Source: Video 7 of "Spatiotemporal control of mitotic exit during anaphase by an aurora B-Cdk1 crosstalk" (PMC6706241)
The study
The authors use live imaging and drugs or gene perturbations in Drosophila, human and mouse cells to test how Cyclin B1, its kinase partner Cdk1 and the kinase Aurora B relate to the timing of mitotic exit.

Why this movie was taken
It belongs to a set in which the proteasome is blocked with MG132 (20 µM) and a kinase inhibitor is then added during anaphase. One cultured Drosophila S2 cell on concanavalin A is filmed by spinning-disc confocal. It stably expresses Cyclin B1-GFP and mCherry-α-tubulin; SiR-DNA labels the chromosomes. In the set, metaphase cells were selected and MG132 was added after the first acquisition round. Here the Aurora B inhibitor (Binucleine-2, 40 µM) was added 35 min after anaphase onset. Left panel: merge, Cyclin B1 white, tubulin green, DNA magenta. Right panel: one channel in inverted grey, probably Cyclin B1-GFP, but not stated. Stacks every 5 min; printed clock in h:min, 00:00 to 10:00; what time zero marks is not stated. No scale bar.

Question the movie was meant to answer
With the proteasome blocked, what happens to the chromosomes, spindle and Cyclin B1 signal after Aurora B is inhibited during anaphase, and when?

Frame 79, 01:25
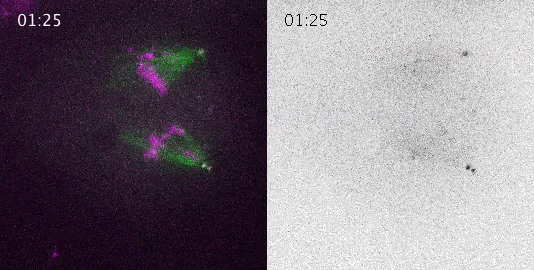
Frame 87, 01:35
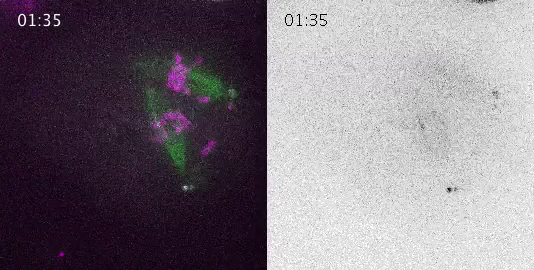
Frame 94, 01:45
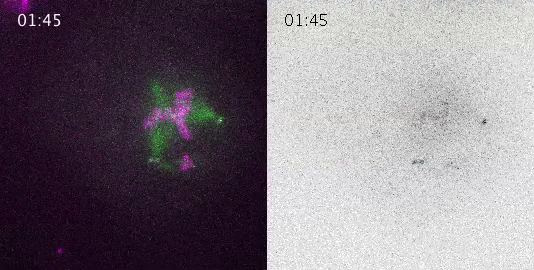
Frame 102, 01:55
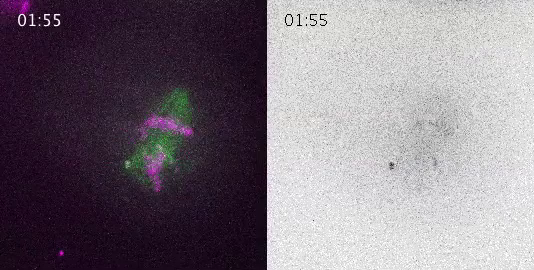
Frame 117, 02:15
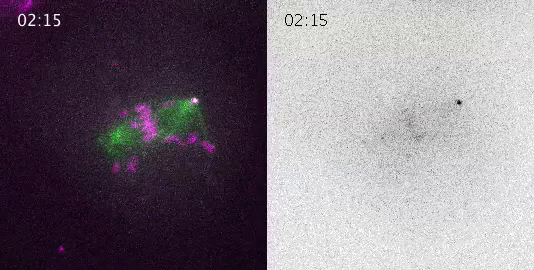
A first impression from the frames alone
Anaphase runs backwards in space: two half-spindles pivot, meet and become one bipolar spindle. Seen: separated sets at 01:15-01:20 lie side by side at 01:25, touch at 01:40, form a branched plate in a three-pole array at 01:45, and sit on a nearly bipolar spindle by 02:15. Established: anaphase normally builds a midzone that keeps the sets apart, and fly cells cluster extra poles with minus-end motors. Inference: without a midzone and with Cdk1 still active, each half behaves as an incomplete metaphase spindle and the halves fuse. The notes record the same outcome, only hours slower, in a companion cell given MG132 alone. So Aurora B inhibition is not required, but it might speed the merger by removing the last links that push the halves apart.

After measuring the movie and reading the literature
Separated half-spindles rejoin into one when exit is blocked
In two of two long-filmed fly cells prevented from finishing division, the separated halves of the spindle came to share an extra tip and ended as one ordinary-looking spindle; in the cell studied here they began to swing round before the Aurora B drug was added.

Two separated half-spindles do come together and become one spindle in this cell. No perturbation test of the mechanism, z-stack or matched control addition was available, so what follows is one cell closely measured and one companion.

The chromosome sets are farthest apart at 01:15-01:20 (71 px) and reach 42 px at 01:40, with the edge gap falling from 38 to 8 px. Centrosomes come from 167 to about 60 px apart, then re-separate to about 104 px. At 04:20 the DNA is one component about the size of the first metaphase plate, and one plate lasts for hours, which argues against chance overlap. Total DNA area fell meanwhile, so I do not claim that every chromosome rejoined.

Tubulin shows the route. By 01:20 both half-spindles have a bundle running past their chromosomes, away from the centrosome. Each becomes a lopsided bipolar spindle; the free ends meet at 01:35-01:40, give three poles at 01:45 and a nearly bipolar array at 02:15.

Is Aurora B inhibition involved? The angle between halves fell from 170 to 95 degrees, and second poles appeared, before the label. Against this, the chromosome sets began to approach only afterwards, so a contribution is not excluded. It is not required: Video 5, with MG132 alone, also ends as one spindle. There the halves share a centrosome-free apex by 01:10, but a bundle also links the centrosomal poles, most chromosomes lie in one plate by 02:20, and a small fragment joins by about 04:15. So the end state is 2 of 2 long S2 movies, the exact route 1 of 2. No speed claim is possible.

Video 9 pivots but is cut short by Cdk1 inhibition, which gives a telophase array within 10 min. The untreated cell does not fuse. Human cells are 0 of 2 in sampled frames; the Figure 4 legend describes two new spindles there. Cdk1 as the permissive factor is well supported in general, but pole clustering by motors is untested here.

The source paper reports the outcome as 'mitotic reversal', with and without Aurora B inhibition, and Figure 3b shows this cell before and after. I did not find the shared pole or three-pole stage described; Figure 6 and the author response images were not opened. Spindle merging is known in fused fly cells and in extract (cited at). What remains is the route in S2 cells. Scoring second-pole growth and fusion in many cells, with motor depletion, a centrosome marker and z-stacks, would settle it.

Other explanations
1. Overlap of two separate half-spindles in projection (5%). For: no z-data; the paper uses maximum projections for its measurements. Against: one plate and two poles persist for hours while the spindle rotates (a check and supplied frames).
2. Sisters never fully parted and bridges pulled them back (10%). For: faint interzonal tubulin; thin threads could be below detection. Against: no DNA bridge above threshold, gap 34-42 px at 01:05-01:20; halves come together sideways and meet at new poles.
3. Aurora B inhibitor triggered the approach (10%). For: set distance falls only after the label. Against: pivot, falling pole distance (167 to 146 px) and second poles come before it; Video 5 fuses without it.
4. Cell rounding or shrinkage pushed the halves together (15% as sole cause; may contribute). For: the array shifts sideways at 01:35. Against: organised second poles and bipolar end state. Cell outline was not measured.
5. Drift, held frames or contrast (under 2%): affect timing, not shape.

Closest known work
Nearest: PMC6706241 (source, opened in passages): same cell and outcome, and second spindles around chromatids in human cells. Left as new: the joining of the halves at a centrosome-free pole in S2 cells.
PMC9485224 (opened in passages): two spindles in fused fly neuroblast/ganglion cells decrease their distance and angle, and X-shaped spindles merge with two organising centres at each pole. Same: arrays merge in one fly cytoplasm. Different: full spindles before anaphase.
PMC3762337 (opened in passages): cites Gatlin 2009 for dynein-driven fusion of two nearby spindles in extract; Gatlin not opened.
PMC3969274 (opened in passages): high Cdk1 in anaphase reactivates the checkpoint, with a modelled return to a prometaphase-like state; no spindle fusion in passages read.
PMC3149067 (abstract only): prolonged metaphase arrest, including non-degradable cyclin B, scatters chromatids.
Potapova 2006: not opened, known only through the source.

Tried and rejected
Aurora B inhibitor as necessary trigger: rejected (Video 5, and pivot before label); as contributor to the chromosome approach: not excluded. Acceleration: cannot be tested with one cell each. Projection overlap: disfavoured by persistence. Bridge retraction: disfavoured by geometry. DNA area as a test that both sets are in the final plate: inconclusive (area falls; display saturation and overlap). The first reader's 'hours slower' in Video 5: mostly the last fragment.

